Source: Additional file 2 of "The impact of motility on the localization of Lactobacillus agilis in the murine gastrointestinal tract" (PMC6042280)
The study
The authors ask whether motility matters for how Lactobacillus agilis, a rod-shaped lactic acid bacterium that can carry flagella, colonizes the mouse gut. They altered a flagellar motor gene in a motile strain and compare parent and mutant in culture, in simulated mucus and in mice.

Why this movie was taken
It is part of the basic check of the mutant strain BKN134, in which the motor gene motB carries a single amino acid change (D23A, the 23rd aspartate to alanine). BKN134 derives from BKN88, a motile strain of chicken origin with wild-type motB, which is filmed in Additional file 1. Bacteria are viewed live with an optical microscope; there is no fluorescent marker. Single grey-scale panel with black bars at both sides; the small rods are the bacteria. The contrast method, medium, frame interval, duration and scale are not stated; no clock or scale bar is visible in the frames supplied.

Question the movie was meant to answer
How do individual cells of the motB (D23A) strain behave in liquid, and is there any swimming, as opposed to passive jiggling or drift?

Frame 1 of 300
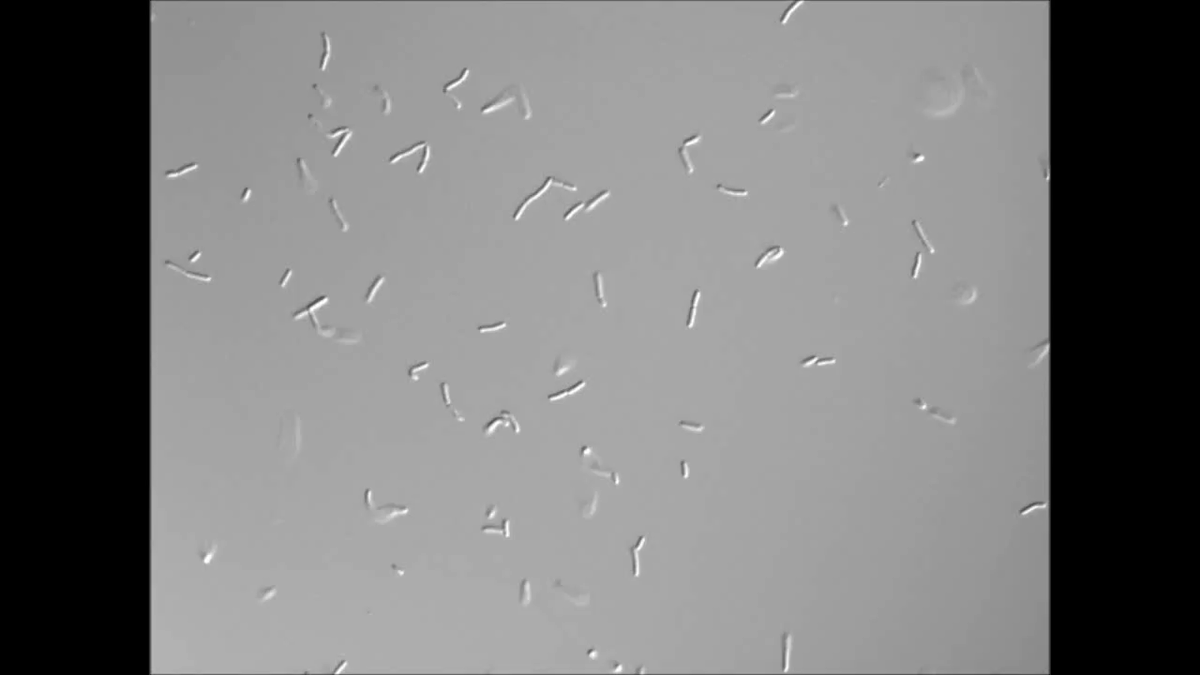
The cells are Lactobacillus agilis BKN134, rods whose flagellar motors carry one altered residue in the stator protein MotB. In well-studied bacteria, MotA and MotB form membrane channels anchored to the cell wall; protons passing through them bind and leave a conserved MotB aspartate, and the resulting shape changes in MotA push the rotor and spin the flagellum. Aspartate 23 is probably that residue, so alanine should leave a stator that cannot use the proton gradient: flagella may still be built, but without torque. The movie tests whether any cell still propels itself, or whether all are left to Brownian motion and fluid flow.

At this moment the population is sparse and mostly dispersed, as single rods, end-to-end pairs and short chains. Many pairs are bent into a V or show a narrowing at mid-length, as expected if daughters stay joined at the pole after septation, so these cells were probably growing recently. Some rods are sharp while others are blurred, tilted or nearly end-on, which places them at different depths and suggests that many are suspended rather than lying flat on the glass. Flagella are too thin to see here, and one frame cannot reveal swimming; that needs displacement along a cell's own axis, independent of its neighbours.

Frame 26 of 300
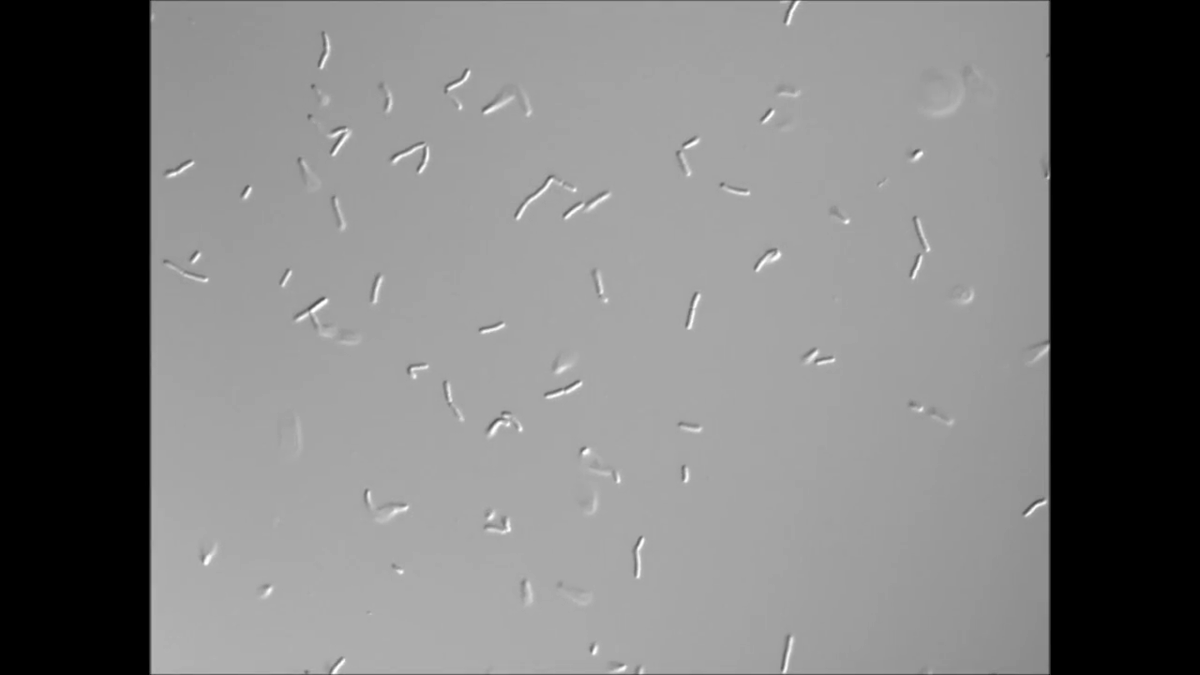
Every BKN134 cell I can follow stays within about one body length of its starting place, and none makes a directed run. The rods shift slightly in differing directions, so bulk flow is not carrying the population along. They also turn and tip: a rod seen almost end-on near the bottom edge now lies flatter, while one member of a pair on the right tilts up as its partner barely changes. These small, uncoordinated changes fit Brownian motion, with water molecules striking the cells unevenly, and need no flagellar torque.

The junctions between daughters also flex: a bent pair in the lower centre partly straightens, from a bend of about 45 degrees to about 30, while staying joined, so the link at the shared pole probably acts as a flexible hinge.

Because the cells still wobble and tilt, firm attachment to the glass cannot explain the lack of swimming for most of them. A stator without proton-driven torque would. In the parent strain's movie, fast swimmers cover a body length in about 13 frames, so if both films share a frame rate, 25 frames would already reveal parent-like swimming; much slower propulsion is not yet excluded.

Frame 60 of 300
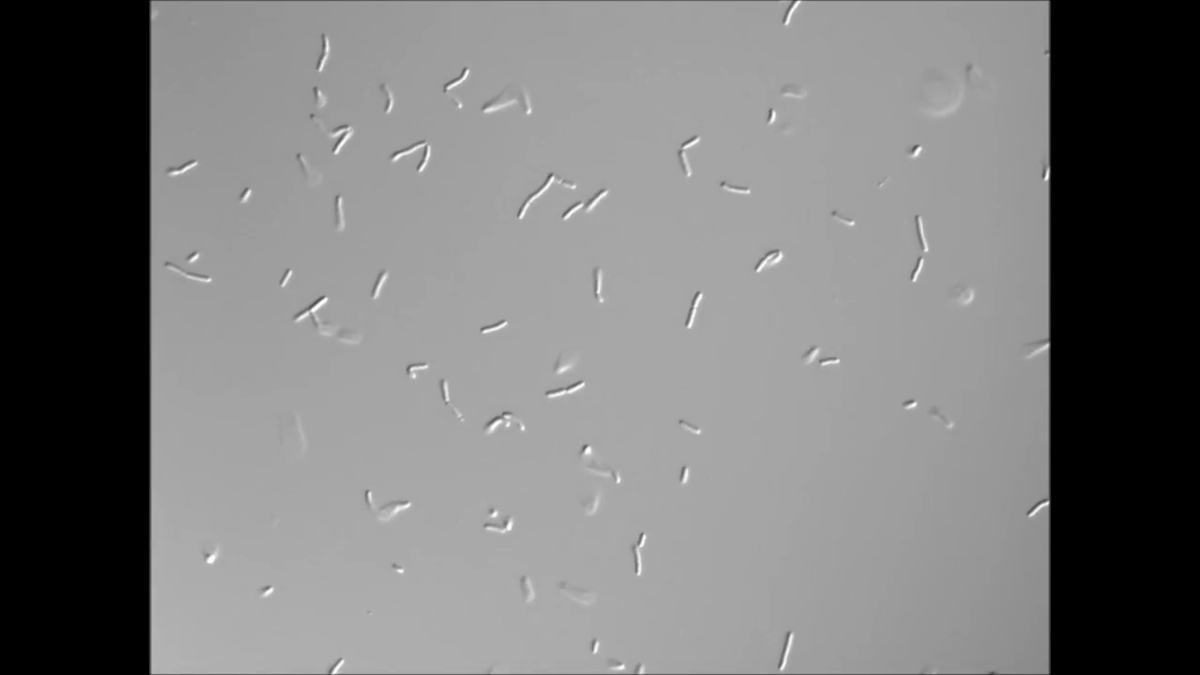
BKN134 cells are still being jostled rather than driven: all the rods I can follow remain close to where they were, and none gains ground along its own axis. The clearest case is a short, tilted rod right of centre. It first turns steeper, then swings back and ends up shallower and lying flatter. A working motor on a stuck flagellum would be expected to turn a cell persistently one way, so this back-and-forth looks more like rotational Brownian motion.

Size matters too. Several short rods turn or tip visibly, while the long chain in the upper centre barely changes heading, as expected because rotational drag rises steeply with length. A joined pair in the lower centre bends more sharply, again suggesting a flexible junction.

One short rod at left, just above the crossed rods, neither shifts nor turns at all, so it is probably stuck to the glass and says little about the motor. The crossed rods beside it still jiggle slightly, as a large, high-drag cluster should. The freely wobbling cells are better evidence, and they fit a MotB that delivers no useful torque.

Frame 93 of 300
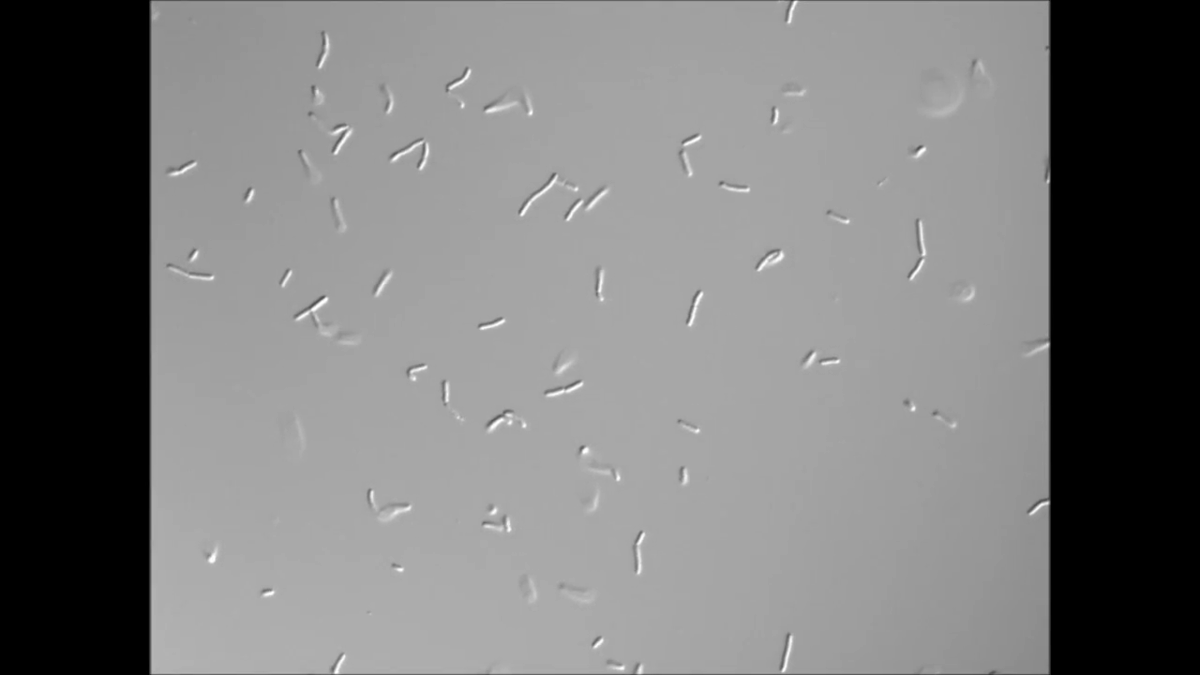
BKN134 cells keep turning and tipping in three dimensions without travelling, so rotational Brownian motion still explains them best. The short rod near the lower right tips from lying fairly flat to almost end-on partway through the interval, yet its centre stays put; a swimming cell would move away along its axis. Other cells change depth or tilt independently: a blurred rod right of centre sharpens beside a neighbour that barely changes, while a rod near the bottom blurs further. Because some cells sharpen as others fade, neither a focus shift nor uniform sinking accounts for this.

Two long rods at right, which began with a clear gap between their facing poles, close most of that gap as both turn the same way. They may be neighbours that have drifted together rather than daughters sharing a wall, although a tether too thin to see could also hold them near each other.

The absence of runs in visibly mobile cells further supports a MotB defect in torque, though these frames cannot distinguish unpowered flagella from missing ones.

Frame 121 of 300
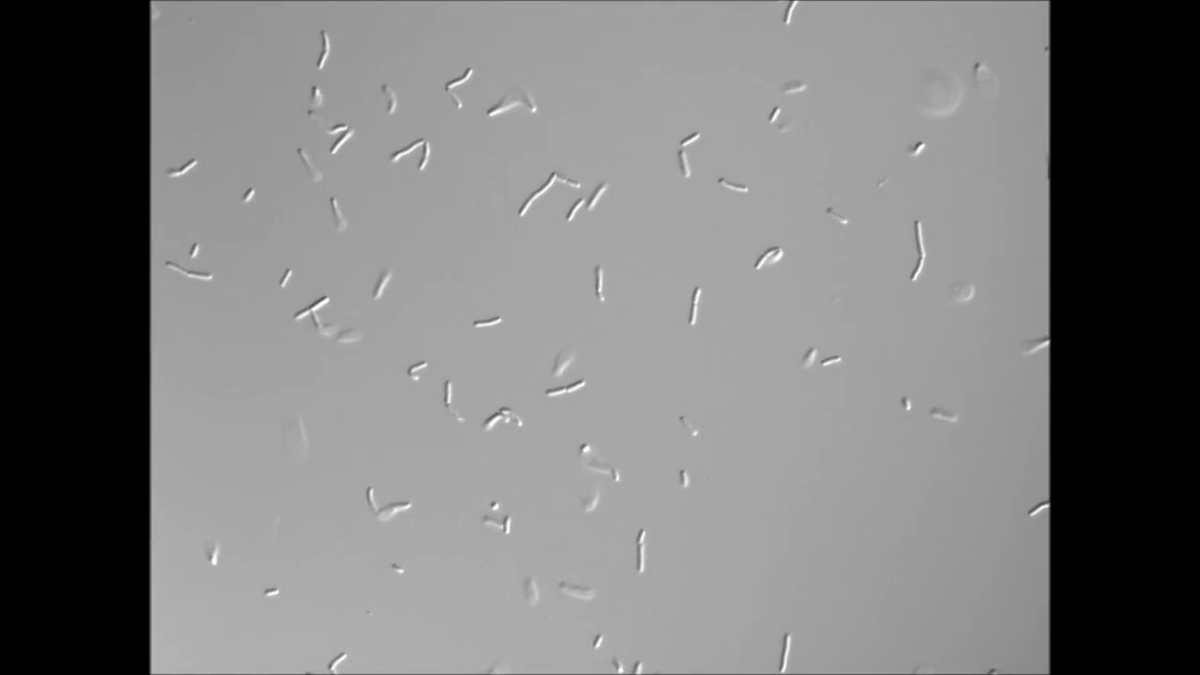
BKN134 cells still diffuse in place: after 28 more frames no rod has left its neighbourhood, and their turns reverse instead of building up. The clearest example is a short rod right of centre, which swings toward horizontal by mid-interval and then back to a slope close to its original one, with little net displacement. Another small rod below centre turns steeper about a nearly fixed midpoint. A motor pushing steadily would instead give persistent rotation or travel, so thermal torque remains the simpler cause.

Linked daughters are also being shaken relative to each other. A bent pair in the lower centre becomes nearly straight, and the dim lower partner of a pair in the upper left comes into focus while its sibling barely changes. The two long rods at right now touch at their facing poles, and the angle between them opens slightly.

Any flagella present are giving no detectable thrust. Cells of the parent strain do swim in their own movie, so the loss belongs to this strain, but that comparison alone cannot pin it on MotB.

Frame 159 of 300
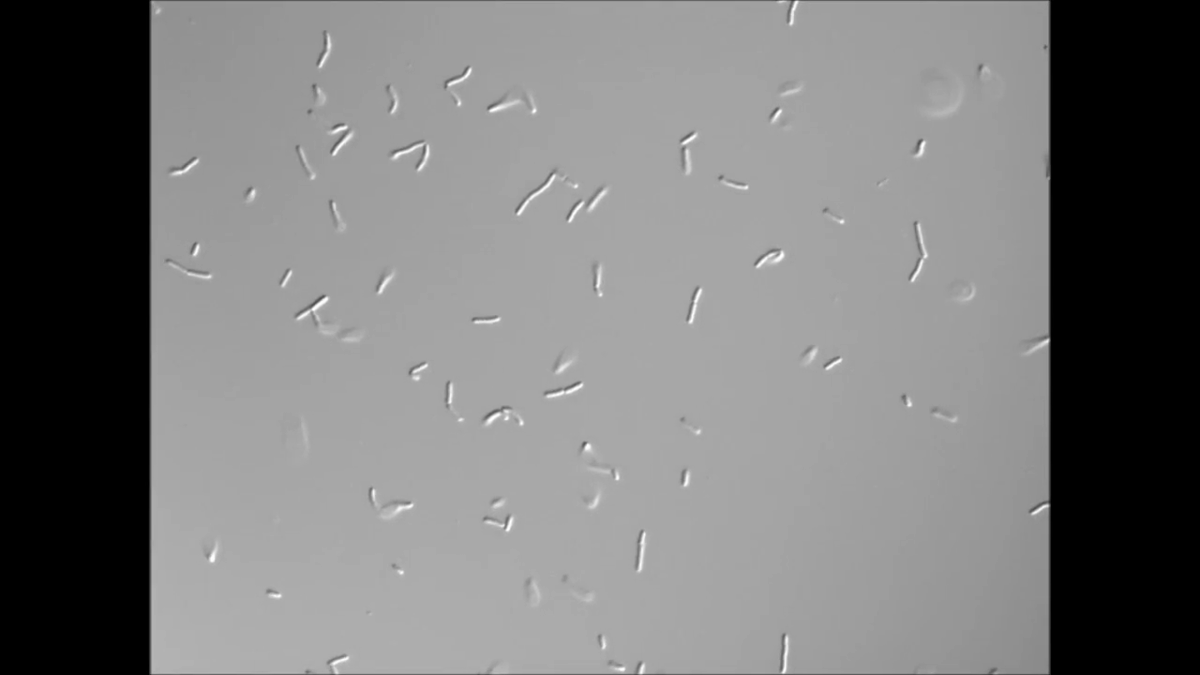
BKN134 cells go on wandering in heading and tilt without gaining ground, and the smallest again turn most. Two short rods on the right become steeper, one at the bottom edge swings past vertical to lean the other way, and a nearly end-on cell in the lower centre tips over to lie flatter, all close to their starting places. A slightly longer rod left of centre drifts through horizontal, overshoots a little and turns back, so its rotation has no lasting sense.

The two long rods at right, whose bend had opened, close it again while their poles stay within about a rod width of each other. Flexing that reverses is what thermal torque predicts for rods in loose contact or on a thin tether, and it shows no steady separation.

Most longer rods keep nearly the same heading. If they are free, the interval is probably short compared with their rotational diffusion time, perhaps seconds; some may instead be held at one end. These 38 frames are still long enough for a fast parent cell to cover nearly three body lengths if the two films share a frame rate, so parent-like swimming is absent and only much slower propulsion remains open.

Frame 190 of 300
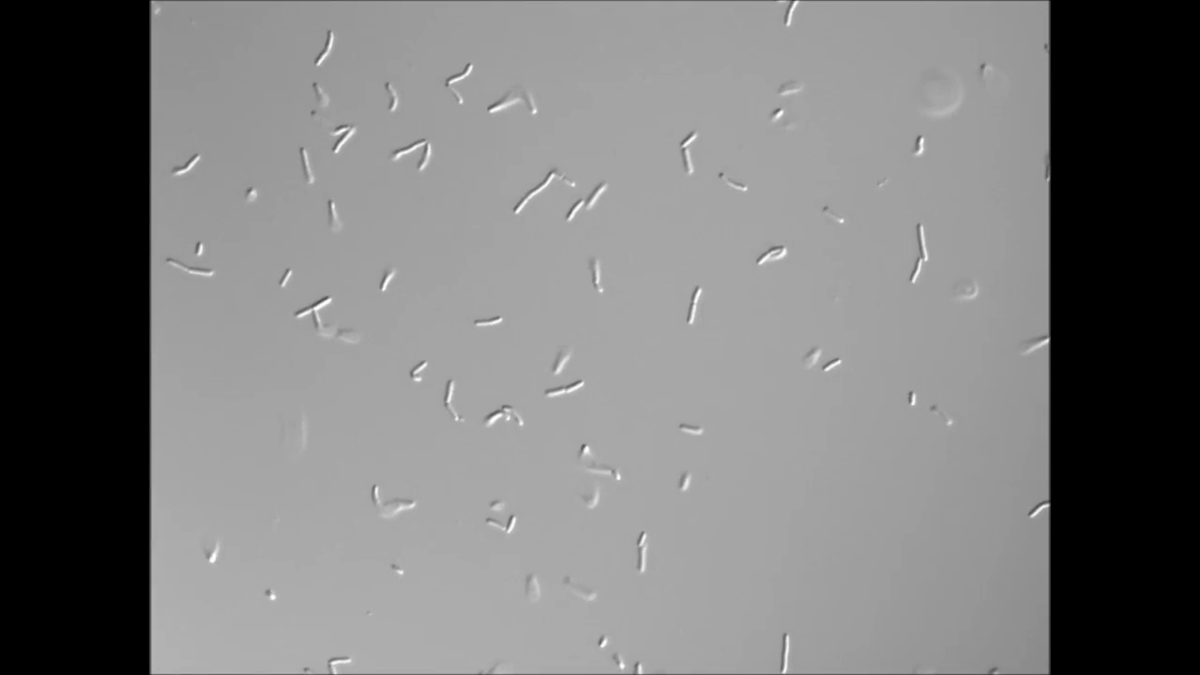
BKN134 cells remain passive: several rods reorient over these 31 frames, but each stays close to where it began. A tilted rod just below and right of centre tips flat early on and then stays level, while a short rod at lower left does the reverse and ends nearly end-on. These opposite changes argue against the whole population settling onto the glass, and thermal torque on individual cells explains both. Two neighbours at lower right also become steeper with little travel.

The daughter junctions keep flexing. A nearly straight pair in the lower centre now shows a clear kink, its upper member leaning away from its partner, though they remain in contact, so this is not evidence of separation.

Several cells edge slightly in the same direction, by much less than a body length. Weak drift may add to the diffusion, but the shifts do not follow the cells' own axes, as flagellar thrust should. The evidence still favours unpowered cells.

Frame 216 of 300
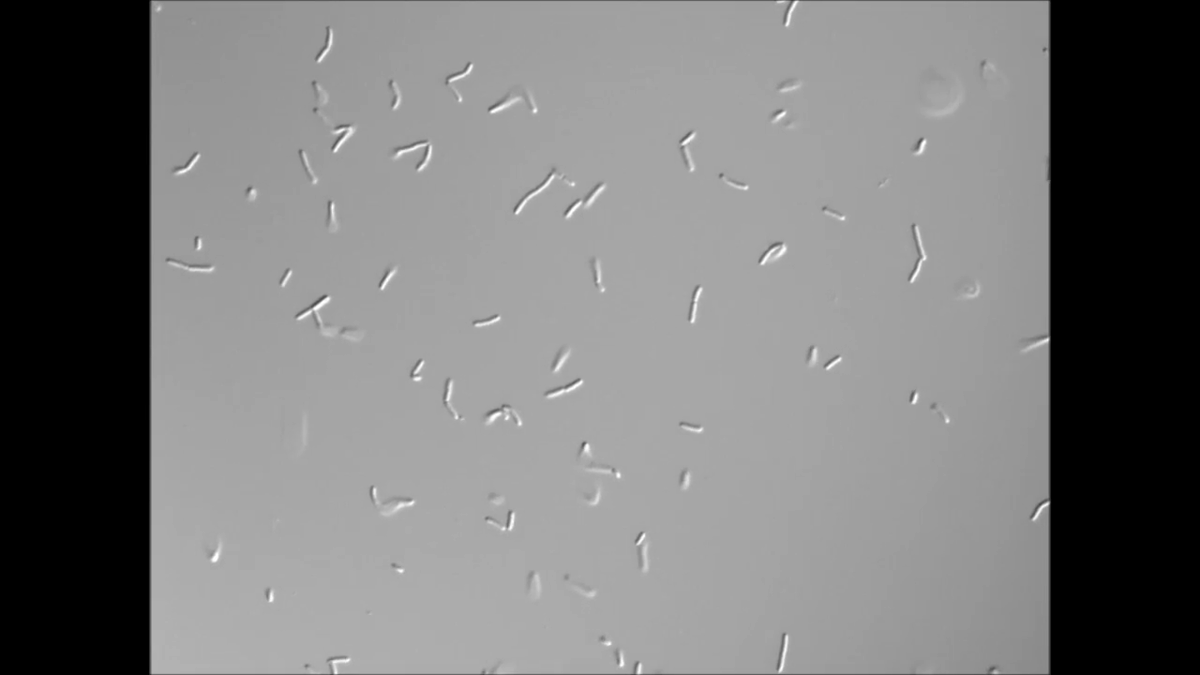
BKN134 cells still reorient without propelling themselves, and one tilt noted earlier now reverses: the short rod at lower left that had ended nearly end-on tips back to show its length. Its return in place is what random thermal torque predicts, and it rules out a lasting attachment in the upright pose for that cell. Elsewhere, a rod in the upper right levels and sharpens along its whole length, a blurred one right of centre turns steeper and sharpens, and a level rod near the centre swings to a shallow slope. None travels along its axis.

Rods in end-to-end contact flex again. The two long rods at right are now kinked more sharply because the upper one swings, while in the kinked lower-centre pair the lower member loses focus, so it probably shifts in depth. Neither pair comes apart clearly.

Several cells edge slightly toward the top whatever their heading, while others stay put, so weak local drift, or some cells held to the glass, is likelier than thrust.

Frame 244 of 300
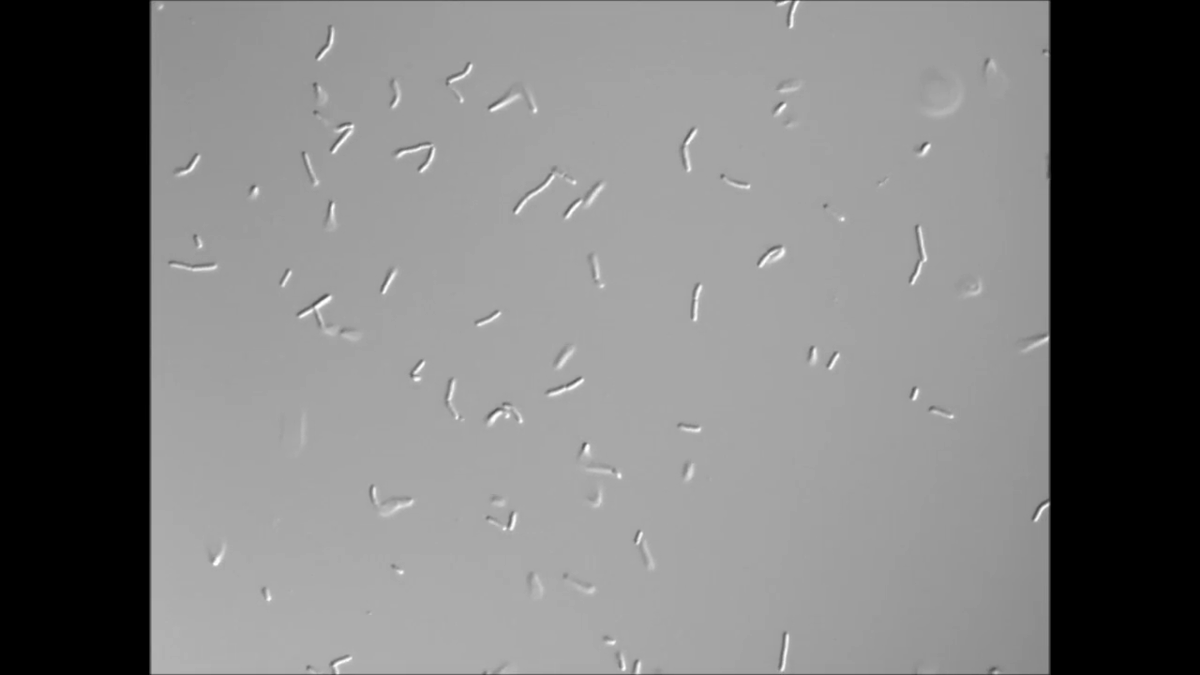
BKN134 cells remain unpowered: they keep exchanging orientation and depth in place, and neighbours do so in opposite senses. In the upper right, a rod that was sharp along its length fades in the middle and slopes more steeply, so it has probably moved or tipped partly out of focus. A dim, sloping rod below it meanwhile levels and sharpens. A short rod near the right edge swings shallower while another right of centre turns steeper. A shared flow or focus shift would not sort cells this way, but independent thermal torques would.

Touching rods also behave individually. The bent pair in the upper centre opens toward straight and the two long rods at right partly lose their recent kink, while the lower-centre pair's lower member swings aside. All stay next to each other.

The slight movement toward the top continues here: cells differ, but on average they shift by about 2 percent of a body length that way, whatever their heading. Weak drift therefore still adds to the diffusion, and it is not thrust.

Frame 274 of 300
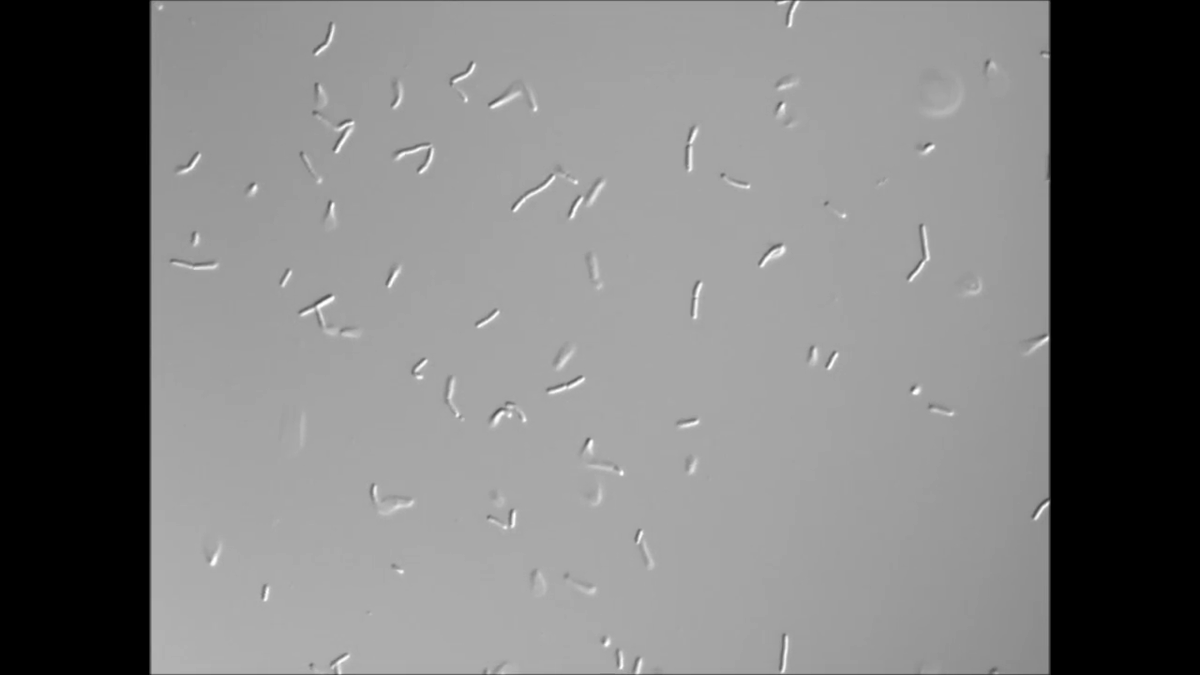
BKN134 cells still show diffusion in place, with no run by any rod I can follow. The level rod just below and right of centre swings through horizontal to slope the other way, and a short rod at lower right shrinks to nearly end-on while its centre barely moves. Another short rod, in the upper right, tips steeper and loses focus at one end, whereas one nearby turns shallower.

One rod left of centre deserves care: it creeps a small fraction of its length roughly along its own axis while its upper end blurs. That is the direction thrust would take, but it is tipping too, and several cells nearby with other headings edge slightly the same way, so diffusion with weak local drift explains it better.

Rods in end-to-end contact flex again: the upper-centre pair becomes straighter, while the two long rods at right regain the kink they had partly lost. Repeated opening and closing fits thermal shaking, and it does not by itself show whether a wall link or mere contact keeps each pair together.

